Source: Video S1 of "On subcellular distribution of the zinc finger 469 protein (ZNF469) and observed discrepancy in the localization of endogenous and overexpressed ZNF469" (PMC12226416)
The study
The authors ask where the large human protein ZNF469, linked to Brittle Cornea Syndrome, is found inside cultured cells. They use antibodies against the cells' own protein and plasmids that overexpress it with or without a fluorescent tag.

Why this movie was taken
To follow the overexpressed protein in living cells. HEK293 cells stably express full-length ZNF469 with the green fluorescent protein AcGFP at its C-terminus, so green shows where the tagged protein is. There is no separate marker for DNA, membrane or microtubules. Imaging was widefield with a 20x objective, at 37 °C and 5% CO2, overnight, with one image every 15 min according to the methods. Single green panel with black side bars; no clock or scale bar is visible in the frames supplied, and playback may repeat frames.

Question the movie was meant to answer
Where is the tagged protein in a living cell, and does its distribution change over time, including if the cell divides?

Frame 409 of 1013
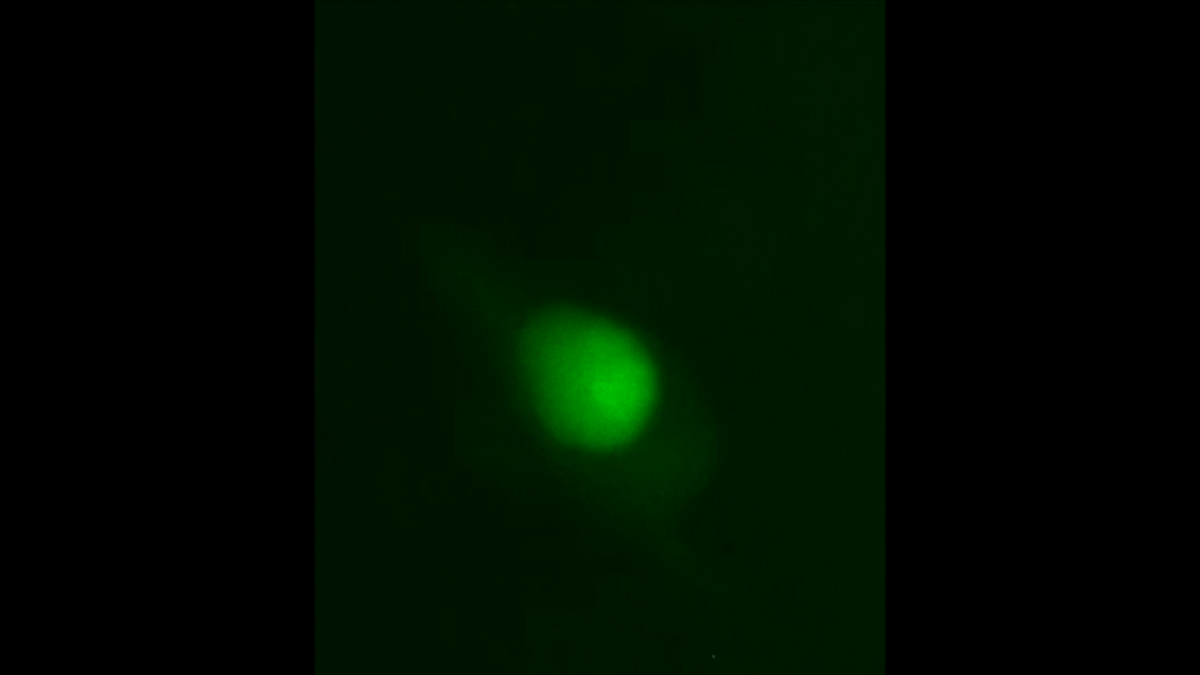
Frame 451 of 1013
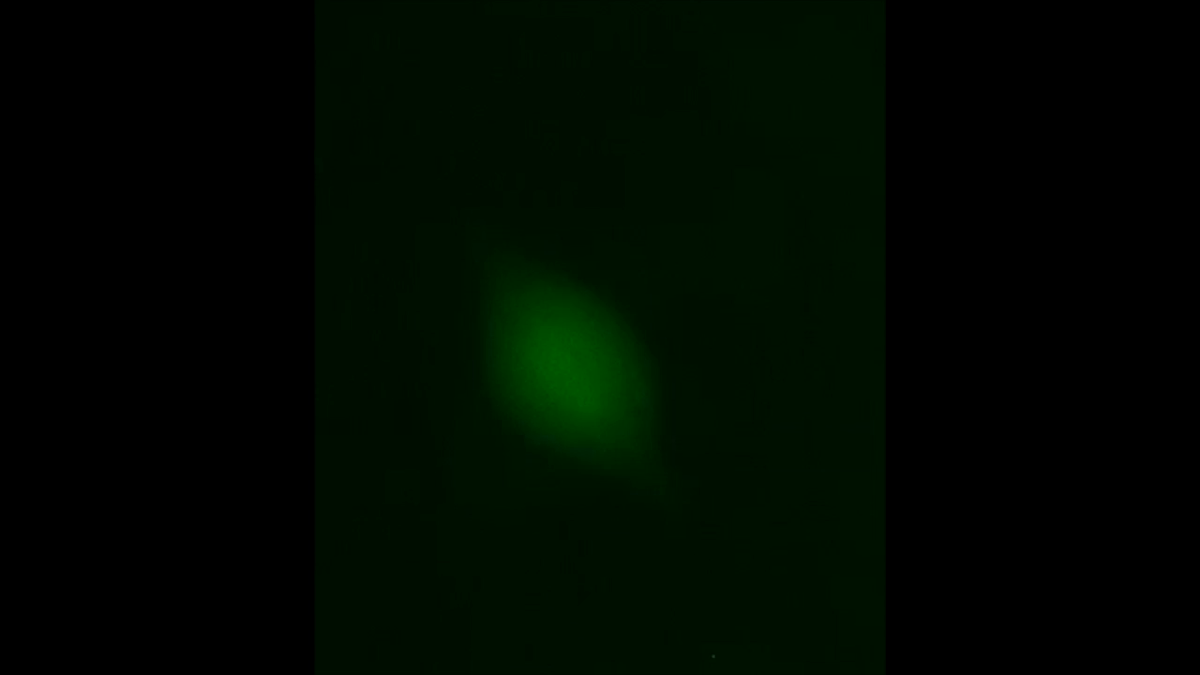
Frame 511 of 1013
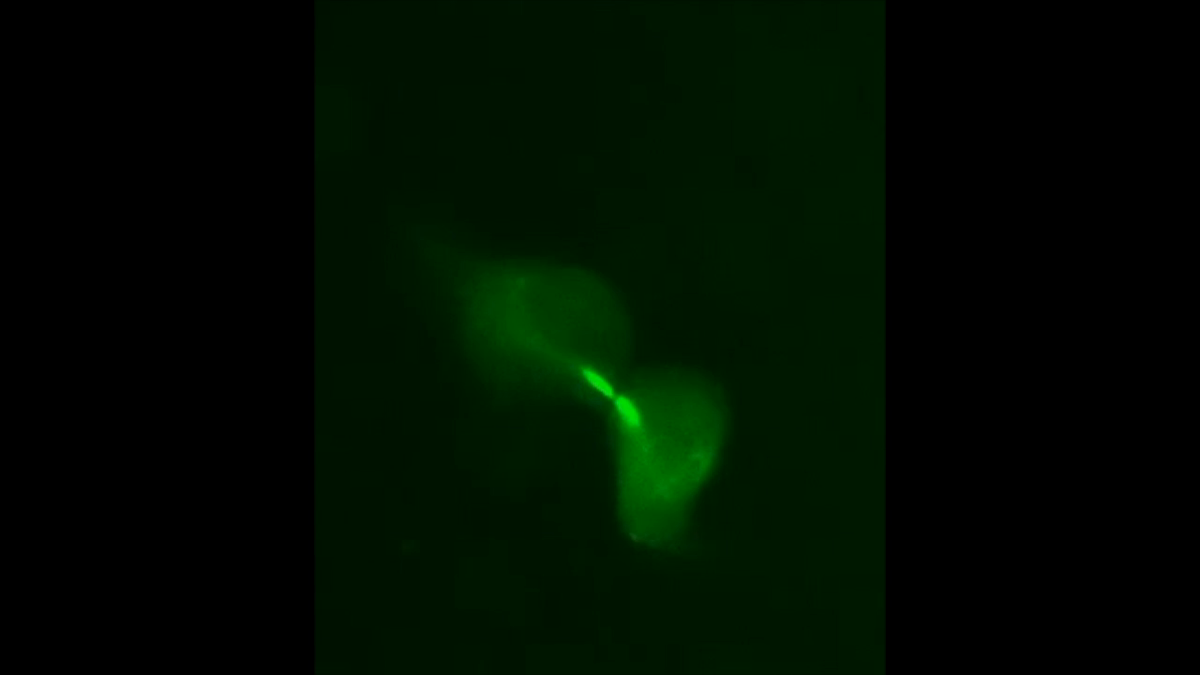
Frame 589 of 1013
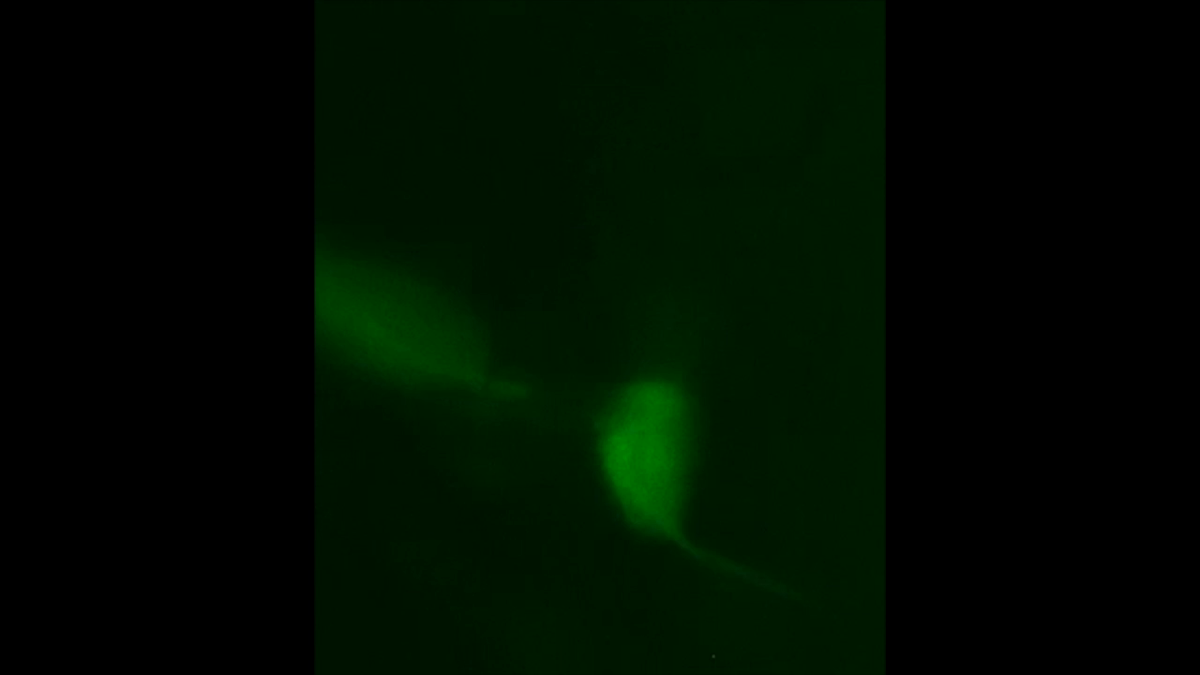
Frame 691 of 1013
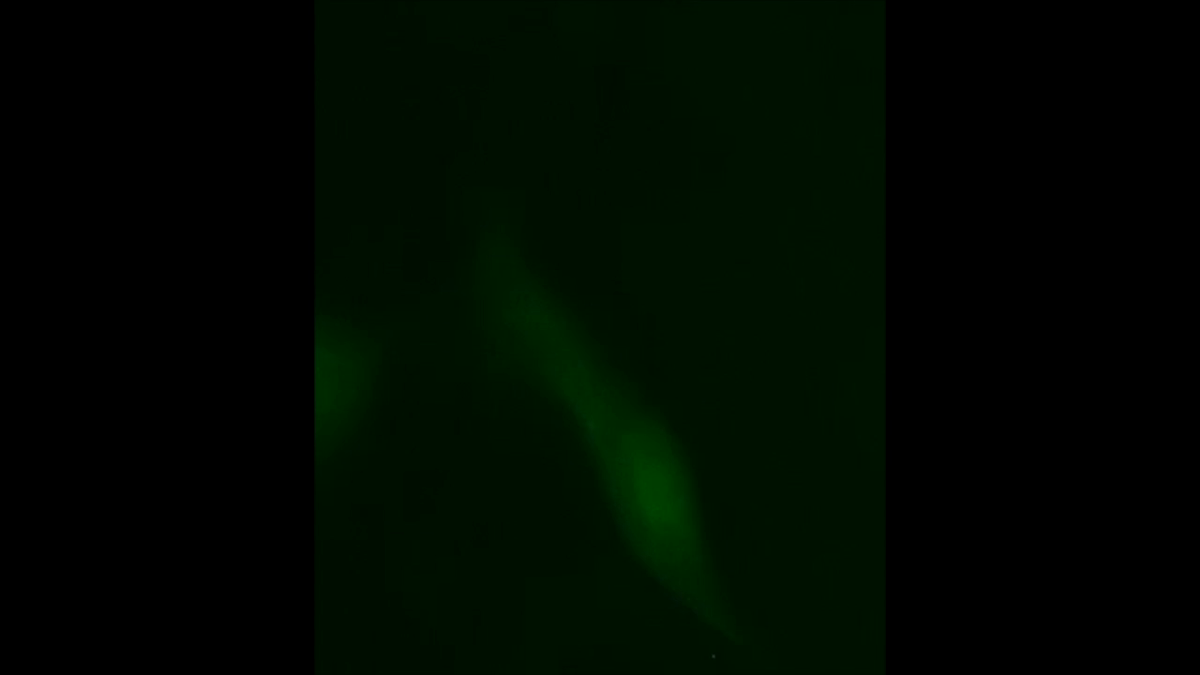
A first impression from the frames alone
Tagged ZNF469 concentrates strongly on the cytokinetic bridge. Seen: one or two recorded images after the pool is smooth through a lens-shaped cell (451-466), the brightest structure becomes two wedges meeting between the daughters (495). They compact to bars (511-523) and fade (552-589). Known: central-spindle microtubules compact into midbody arms with this shape and timing. Inference: a protein studied as a nuclear zinc-finger factor binds these bundles or a partner, perhaps once mitotic kinase activity falls. Better focus sharpens the bars but cannot explain enrichment above dimmer cytoplasm in the same image. Overexpression, or a fragment that keeps the C-terminal tag, could create the binding.

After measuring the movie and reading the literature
Tagged ZNF469 gathers on the dividing-cell bridge
In the one division filmed, a human cell overproducing fluorescent-tagged ZNF469, a gene-regulatory protein, briefly shows two bright bars of it on the thin bridge between the daughter cells, as the authors already report.

In the one division filmed (1 of 1), a HEK293 cell overproducing ZNF469 with a green C-terminal tag briefly shows two bright bars on the bridge between its daughters. The first reader saw this correctly, and the authors report it.

What could not be tested comes first. This line has no tubulin or DNA marker, no AcGFP-only control was found, and no blot of transfected cells was seen. Cause and mechanism are untested.

What is seen: in the recorded images before cleavage the green pool is smooth. In the next, beginning at frame 489, two wedges meet between the daughters. Over three images the arms are 4-13 times brighter than their flanks and narrow from 31/26 to 8/7 pixels, with a gap that is clear at frame 539. Two images are clipped, so their contrast is a lower bound. The arms then fade. Widths read larger again at 559-599, where signal is faint or defocused, so narrowing is shown only to 539, and a weak trace may remain at 599. Gain alternates and focus changes, so comparisons are within images.

The shape fits central-spindle microtubules compacting into midbody arms. For this cell that is inference. In other cells the paper shows tagged protein overlapping acetylated tubulin on bridge flares in GM847 and labelling a HeLa bridge (Fig. S5C, D). The match is imperfect: in S5C green stops short of the innermost tubulin arms. DNA spots also lie on the HeLa bridge, though the green arms are continuous.

Evidence goes against a native role. In both displayed tubulin-labelled bridges stained for endogenous ZNF469, HEK293 (Fig. 3C) and HeLa (Fig. 4E), the arms are red with only scattered green puncta. Poor antibody access to dense bridges, or low expression in HEK293, could contribute. The authors say the midbody signal may be a consequence of overexpression and mention condensate wetting of microtubules. The reader's kinase idea is untested, and metaphase spindle labelling in GM847 (Fig. S5B) speaks against a strict exit-only switch.

Video S2 contains no division in its 78 distinct images, so repetition cannot be tested live.

The finding is in the abstract, Results, Video S1 legend and graphical abstract. The nearest other opened case is Kaiso, a zinc-finger repressor on spindle and midbody, including a tagged fragment in HEK293; NcoA4 is similar. What remains new is a measured narrowing in one cell. The observation is real; novelty and interest are low.

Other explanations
(1) Overexpression creates the binding, including condensate wetting of bundled microtubules. This is a cause of the same localisation, not an alternative to it: about 70%. For: endogenous staining lacks bridge bars in 2 of 2 displayed tubulin-labelled bridges; the authors raise it and note absence from spindle and midbody proteomes. Against: untested.
(2) A fragment keeping the C-terminal AcGFP carries the bridge signal: about 20%, also within the main explanation. For: extra bands in blots of endogenous protein (Fig. 1B), which is indirect. Against: antibody and GFP coincide in interphase HEK293 nuclei and untagged protein gives similar nuclear foci (Fig. 2); neither tests the bridge. No blot of transfected cells was seen.
(3) AcGFP alone or cell thickness: about 5%. The bridge is thinner than the cell bodies yet 4-13 times brighter than flanks. No AcGFP-only control was found in the passages read.
(4) Focus, gain or display artefact as the cause: about 3%. Focus sharpens the bars and clipping flattens them, but contrast persists at 539 with no clipped pixels.
(5) Chromatin or trapped condensates in the bridge: about 5%. For: DNA-dye spots lie on the HeLa bridge in Fig. S5D. Against: those are isolated spots, the green arms there are continuous, and no DNA dye is seen on the arms in S5C. There is no DNA marker in the movie.

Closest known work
Nearest: PMC12226416 (opened; checks and all figures): same movie, same finding, same caveat. What is left as new is only the measured narrowing and fading in one cell.
PMC2821401, Kaiso (passages read): zinc-finger transcriptional repressor on spindle microtubules and, at telophase, the midbody with an unstained division plane; a GFP-tagged fragment marks the midbody in HEK293. Differs: endogenous protein is seen there too and targeting domains are mapped.
PMC3144208, NcoA4 (passages read): transcriptional coactivator on spindles and midbodies, with alpha-tubulin co-precipitation. Differs: not described there as a zinc-finger protein.
PMC8414691, SRCAP (not opened, search result only): chromatin ATPase on the mitotic apparatus.
A search for ZNF469/PRDM5 with mitosis returned no earlier mitotic report among its hits.

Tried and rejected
Focus, gain and clipping were checked and rejected as the cause. The median-multiple mask was not used as a time course because it also selects a bright nucleus or daughter (62% at frame 409). The automatic profiles at 559 and 581 picked both 'arms' within one peak and were replaced by hand-placed arms refined to local maxima. My earlier statements were corrected: contrast 'at least 6 times' becomes 4-13 times, sharp signal 'reaching zero' at 599 means below threshold, and DNA spots on the S5D bridge are now reported. Integrated signal was not compared across images because gain alternates.

